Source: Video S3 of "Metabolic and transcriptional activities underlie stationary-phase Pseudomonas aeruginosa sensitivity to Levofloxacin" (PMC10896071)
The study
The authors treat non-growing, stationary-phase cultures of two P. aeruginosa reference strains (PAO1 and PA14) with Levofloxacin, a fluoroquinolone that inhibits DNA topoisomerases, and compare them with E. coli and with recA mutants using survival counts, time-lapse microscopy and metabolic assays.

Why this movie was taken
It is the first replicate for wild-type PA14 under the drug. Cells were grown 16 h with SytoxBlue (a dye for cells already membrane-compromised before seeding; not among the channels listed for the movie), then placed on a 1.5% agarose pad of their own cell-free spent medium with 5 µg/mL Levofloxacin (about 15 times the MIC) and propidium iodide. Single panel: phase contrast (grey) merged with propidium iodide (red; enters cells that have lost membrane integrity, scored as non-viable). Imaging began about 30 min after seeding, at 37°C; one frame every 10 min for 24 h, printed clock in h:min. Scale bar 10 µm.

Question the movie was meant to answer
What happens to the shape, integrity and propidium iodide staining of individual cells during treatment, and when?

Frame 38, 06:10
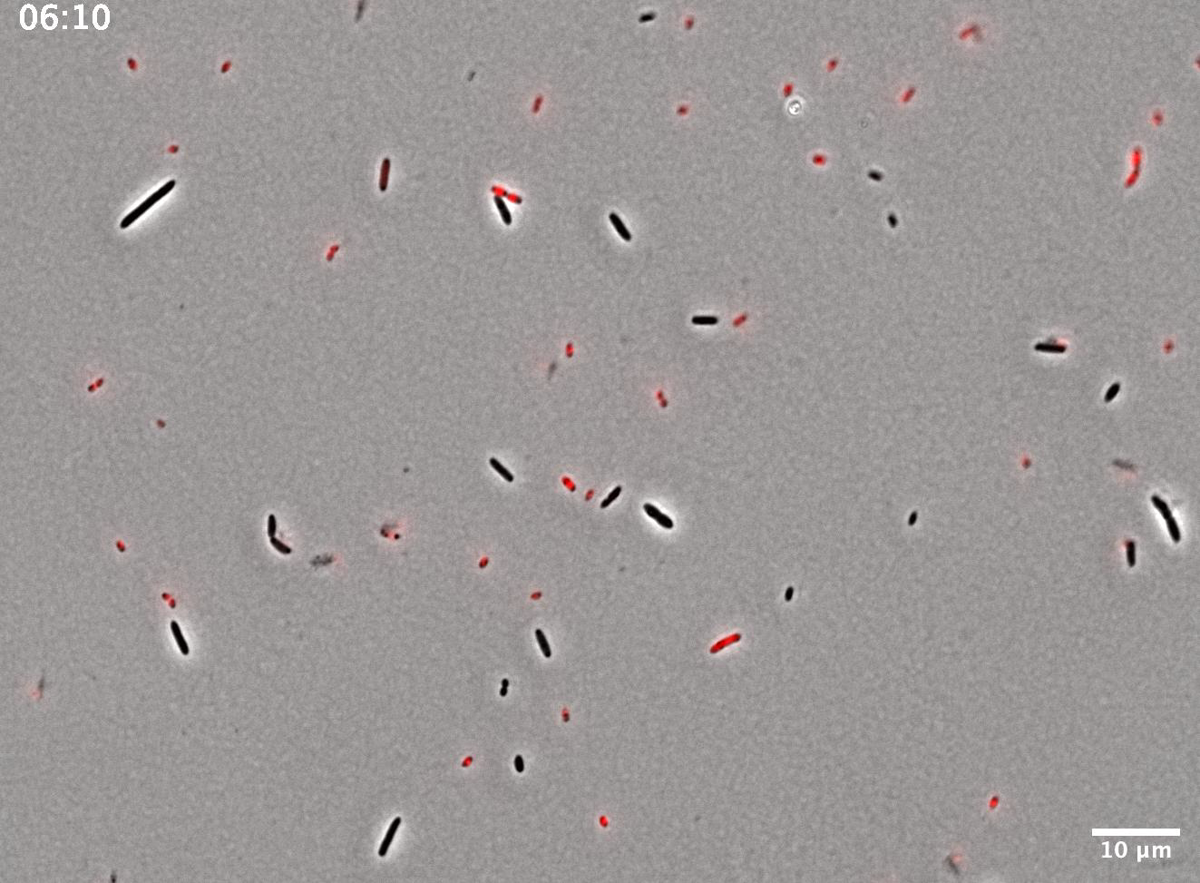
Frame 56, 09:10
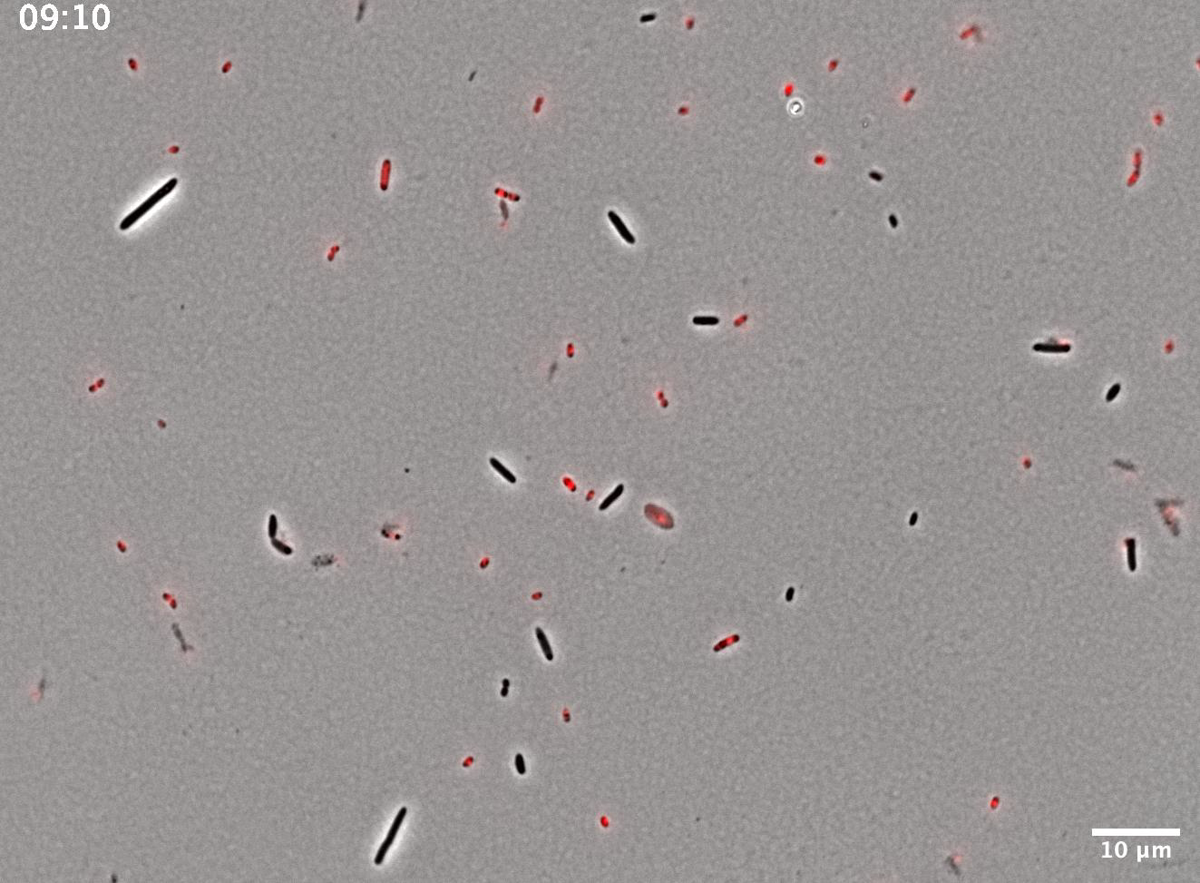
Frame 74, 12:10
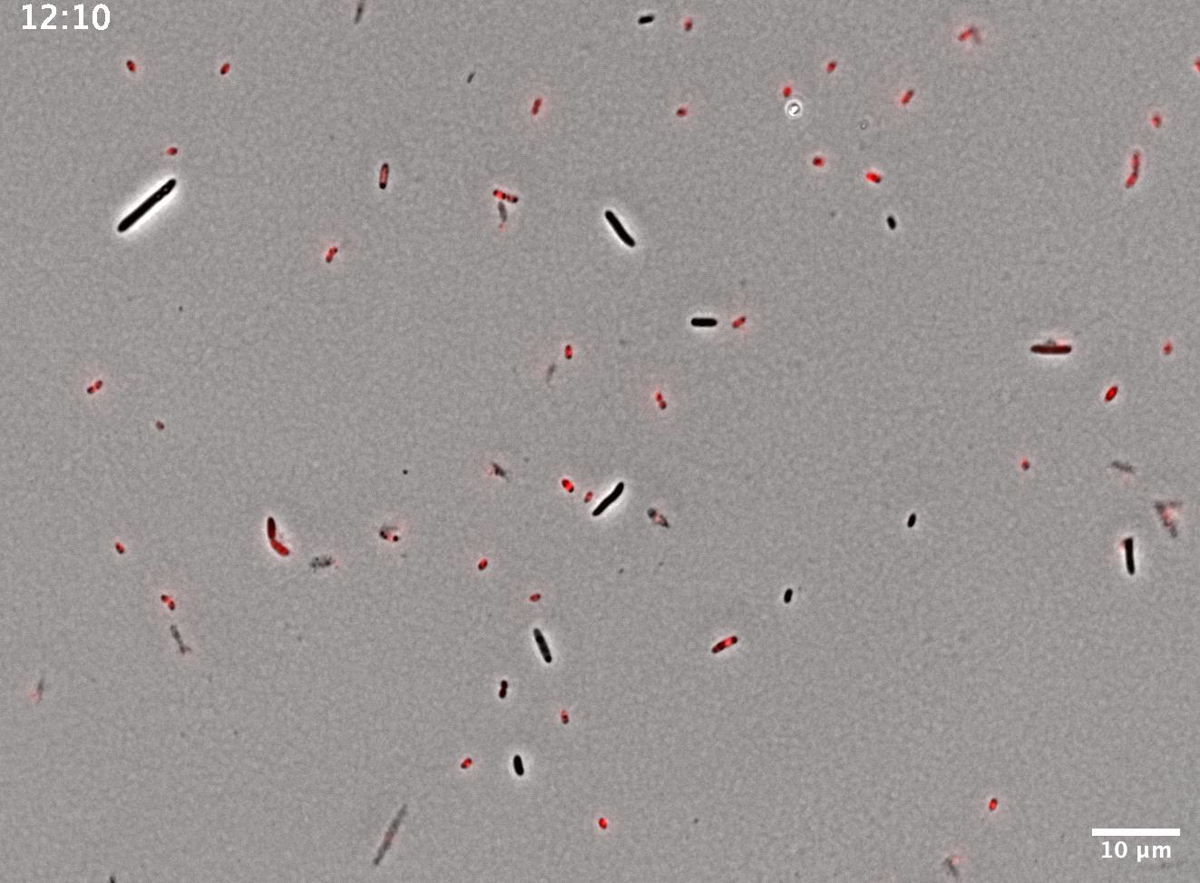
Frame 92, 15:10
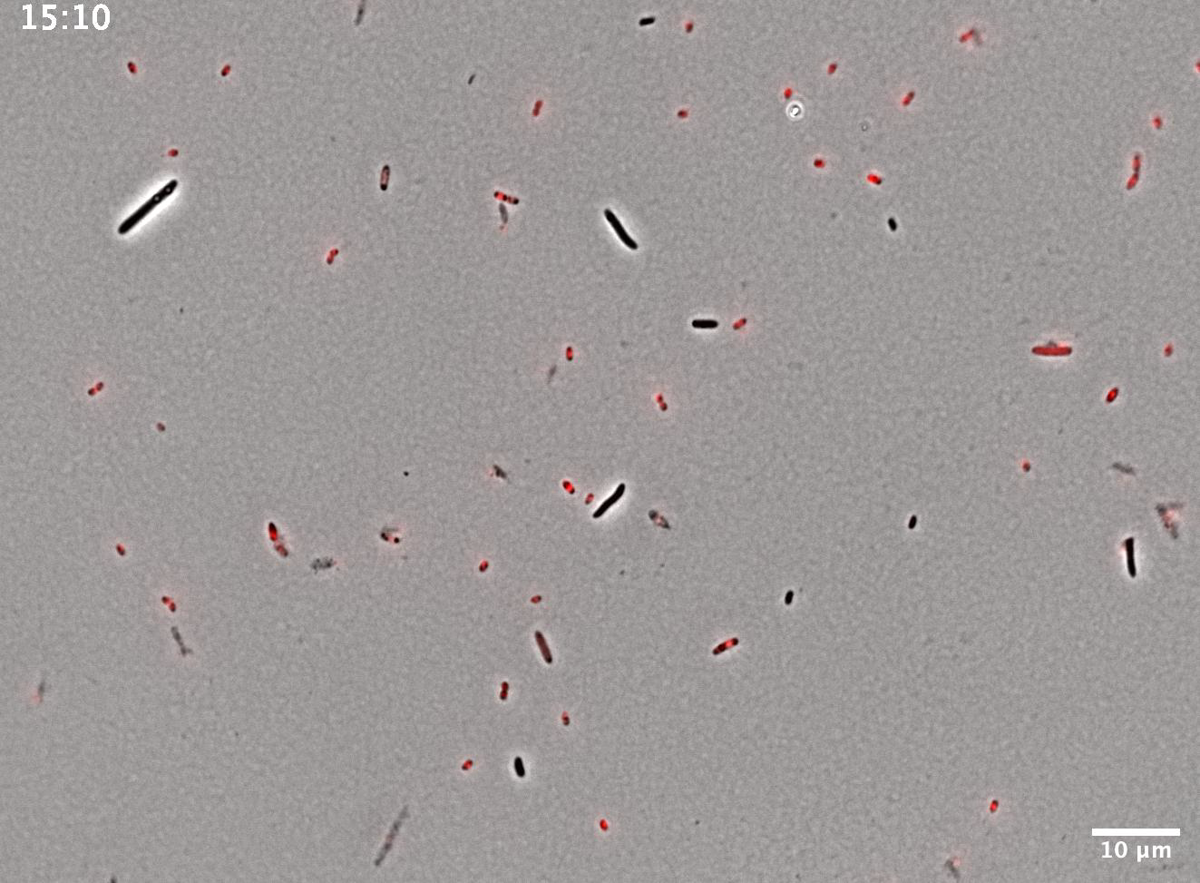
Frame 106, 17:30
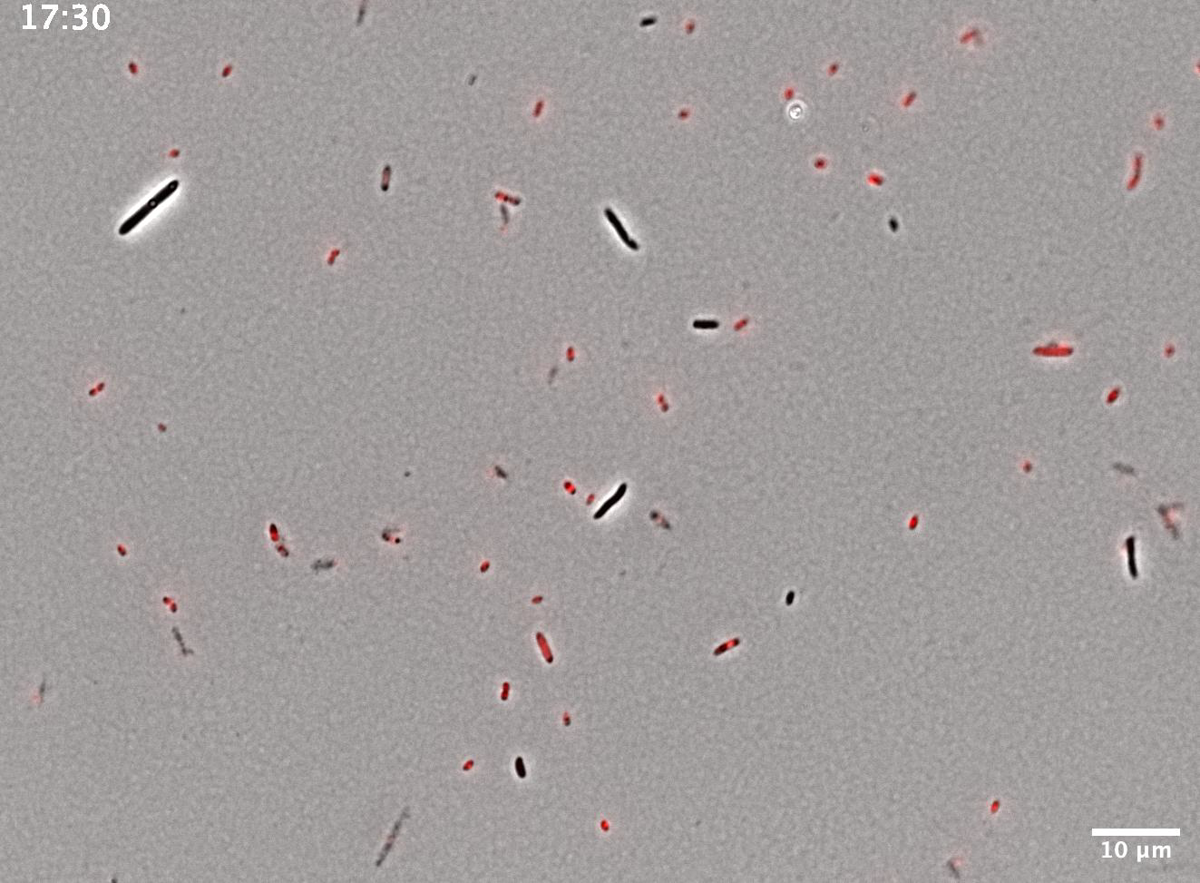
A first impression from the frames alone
An arrested cell resumes growth about when its two dense neighbours lyse: possible feeding on lysate. Seen: this rod stays near 3.3 µm from about 01:40, notches from about 05:00 and recovers by 08:10. It reaches about 3.8 µm by 09:10 and about 5.1 µm by 12:10, then almost stops (5.1 µm at 15:10, 5.4 µm by 17:30). The neighbour on one side becomes a stained oval at 09:10 and is a remnant by 10:10. The neighbour on the other side becomes a sphere at 09:50 and a ghost by 10:00. Most of the growth pulse therefore falls in the hours when fresh lysate was available a few cell lengths away. Inference: nutrients from lysed kin may have restarted a starved cell in drug, and renewed growth may have preceded its own burst at 17:40. Strong caveat: slight regrowth began before either neighbour lysed, and this is one cell.

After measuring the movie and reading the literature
Stalled drugged cell restarts before its neighbours burst
One drug-treated bacterium that had stopped growing for six hours started again about an hour before the first of its two neighbours burst, so those bursts did not restart it, and in four movies nearby cell death was not followed by detectably faster growth.

Tests that would settle the cause, namely killing chosen neighbours, adding lysate, a drug-free pad, or a damage reporter, cannot be run on these movies. Timing can be tested, and it goes against the first reader's explanation.

The rod grows to 3.1 µm in two hours and then stops: from 02:00 to 08:00 its rate is -0.003 µm/h. Its area steps up at 08:10 and its length from 08:20. It grows at 0.59 µm/h until 09:10. Only then does the south-east neighbour become a PI-positive oval; the north-west neighbour rounds up at 09:50 and is a ghost at 10:00. Growth then falls to 0.18 µm/h. A second pulse of 0.61 µm/h runs from 11:20 to 12:10, followed by a stop, slower growth, and burst at 17:40. Other cells barely change length in the restart frames, so focus is not the cause. The reader's own refutation criterion, full rate before 09:10, is met.

Across four wild-type movies, growth after a death within 12 µm did not exceed growth at shuffled death times (n = 10, 27, 230, 93; p = 0.58, 0.81, 0.81, 0.16). A shift of 0.1 µm/h in all pooled, or 0.2 in PA14, would have been seen; smaller or later effects would not.

Some results cut the other way. The second pulse began 1.5-2.2 h after the two nearby losses, so delayed feeding there remains possible, although an equal pulse had already occurred without them. The south-east neighbour shrank while still PI-negative before the restart, so a leak is possible.

My alternative, a cell-intrinsic stop and restart, is also thin. By a strict rule 2 of 44 PA14 cells restart, 2 of 20 here and 0 of 24 in the replicate; only this cell does so repeatedly. PAO1 gave 11 automatic hits in 266 cells, and both that I inspected were confounded. The width gain and notch loss at restart do not generalise: width rose at two of three PA14 restarts, the second cell had no notch, and a neighbour lost a deeper notch without stopping. Mechanism is untested.

The source paper's Figs 2 and 3 and the text I read score cells only at 0, 1, 3, 5, 7 and 24 h, with no length curves. Nearest known work is heterogeneous delayed regrowth of drug-free E. coli; feeding on dead cells is known in bulk. What is left is one clean stop-and-go trace in drug, of low interest.

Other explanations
1. THE TWO LYSES RESTARTED THE CELL (2%). For: they fall inside the overall growth period; lysate feeds starved cells in bulk. Against: the restart precedes them by 1-1.7 h.

2. LEAKAGE FROM THE SE NEIGHBOUR BEFORE LYSIS (about 10%). For: its area fell from 3.78 µm² (06:30) to 3.38 (08:30) while dark, before and across the 08:10 restart. Against: most shrinkage (to 3.43) was over by 08:00 with no response, PI-negative until 09:10. Untested: leakage cannot be seen here.

3. LYSATE PROLONGED GROWTH OR FED THE SECOND PULSE (about 12%). For: that pulse starts 1.3-2.2 h after the two losses. Against: growth first slowed; an equal pulse (0.59 µm/h) had occurred with no lysis nearby; population test negative. Change in rate within 12 µm versus shuffled times: S3 -0.026 vs -0.022 µm/h (n=10, p=0.58); S4 -0.100 vs -0.046 (n=27, p=0.81); S1 -0.089 vs -0.057 (n=230, p=0.81); S2 +0.023 vs -0.013 (n=93, p=0.16). Closest to a positive: S2 at 8 µm, +0.054 vs -0.009, n=38, p=0.087. Window is 1.5 h, so later effects are missed.

4. ABORTED DIVISION (about 4%). For: notch before restart. Against: shallow, off-centre, and already fading before length rose.

5. FOCUS OR THRESHOLD ARTEFACT (<2%). Against: other cells flat in the same frames.

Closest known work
Nearest: PMC8858994 (opened, passages). Stationary-phase E. coli on fresh LB pads split into immediate, delayed and non-growing cells, with restart tied to dissolving damage foci. Same: single-cell delayed regrowth. Differs: fresh medium, no drug, E. coli, an initial lag rather than a stop after growth. Left as new: one PA14 cell that grew, stopped for 6 h and restarted in drug, plus one smaller example.

PMC5296608 (opened, passages): starving E. coli recycle nutrients from dead cells, density-dependent, bulk. It supports feeding as plausible in principle; the passages read give no single-cell timing and no drug.

PMC8902688 (opened, passages): E. coli lysate raises final density in nutrient-poor and lowers it in nutrient-rich conditions, bulk.

PMC4348357 (opened, passages): lysed P. aeruginosa kin trigger the Gac/Rsm danger response in neighbours; not growth restart.

PMC4834629 (listing only): explosive lysis in P. aeruginosa.
PMC12074638 (listing only): single-cell histories under lethal antibiotics in E. coli; not opened, so it may contain similar traces.

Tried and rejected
- Whole-field focus or scale change at restart: rejected.
- An earlier nearby death as trigger: the last within 12 µm was PI entry in the cell 5.1 µm away at frame 21 (03:20), about 4.8 h before restart. A slow leak from it is not excluded.
- Acceleration after death at 8, 12 and 20 µm: no significant rise in any of four movies. A spike-in of +0.2 µm/h is detected in PA14 pooled (p<0.001) and +0.1 in all four pooled (p=0.001), but +0.05 would be missed. Events share cells and frames, so p values are approximate.
- Restarts preceded by a death within 12 µm and 2 h: S3 0 observed vs 0.47 expected, S1 1 vs 1.56, S2 1 vs 0.66. Looser rules in S4 gave 1 of 2. Numbers are too small to show absence of a link.
- Notch or turgor recovery as a general gate: not supported.
- General pulsing of the population: dropped; 1 of 44 PA14 cells has repeated restarts, 0 of 266 in PAO1.
- PAO1 hits: one beside a filament that broke, one two abutting cells; the rest uninspected.
- Not runnable: neighbour ablation, added lysate, a drug-free pad, any damage or turgor reporter.

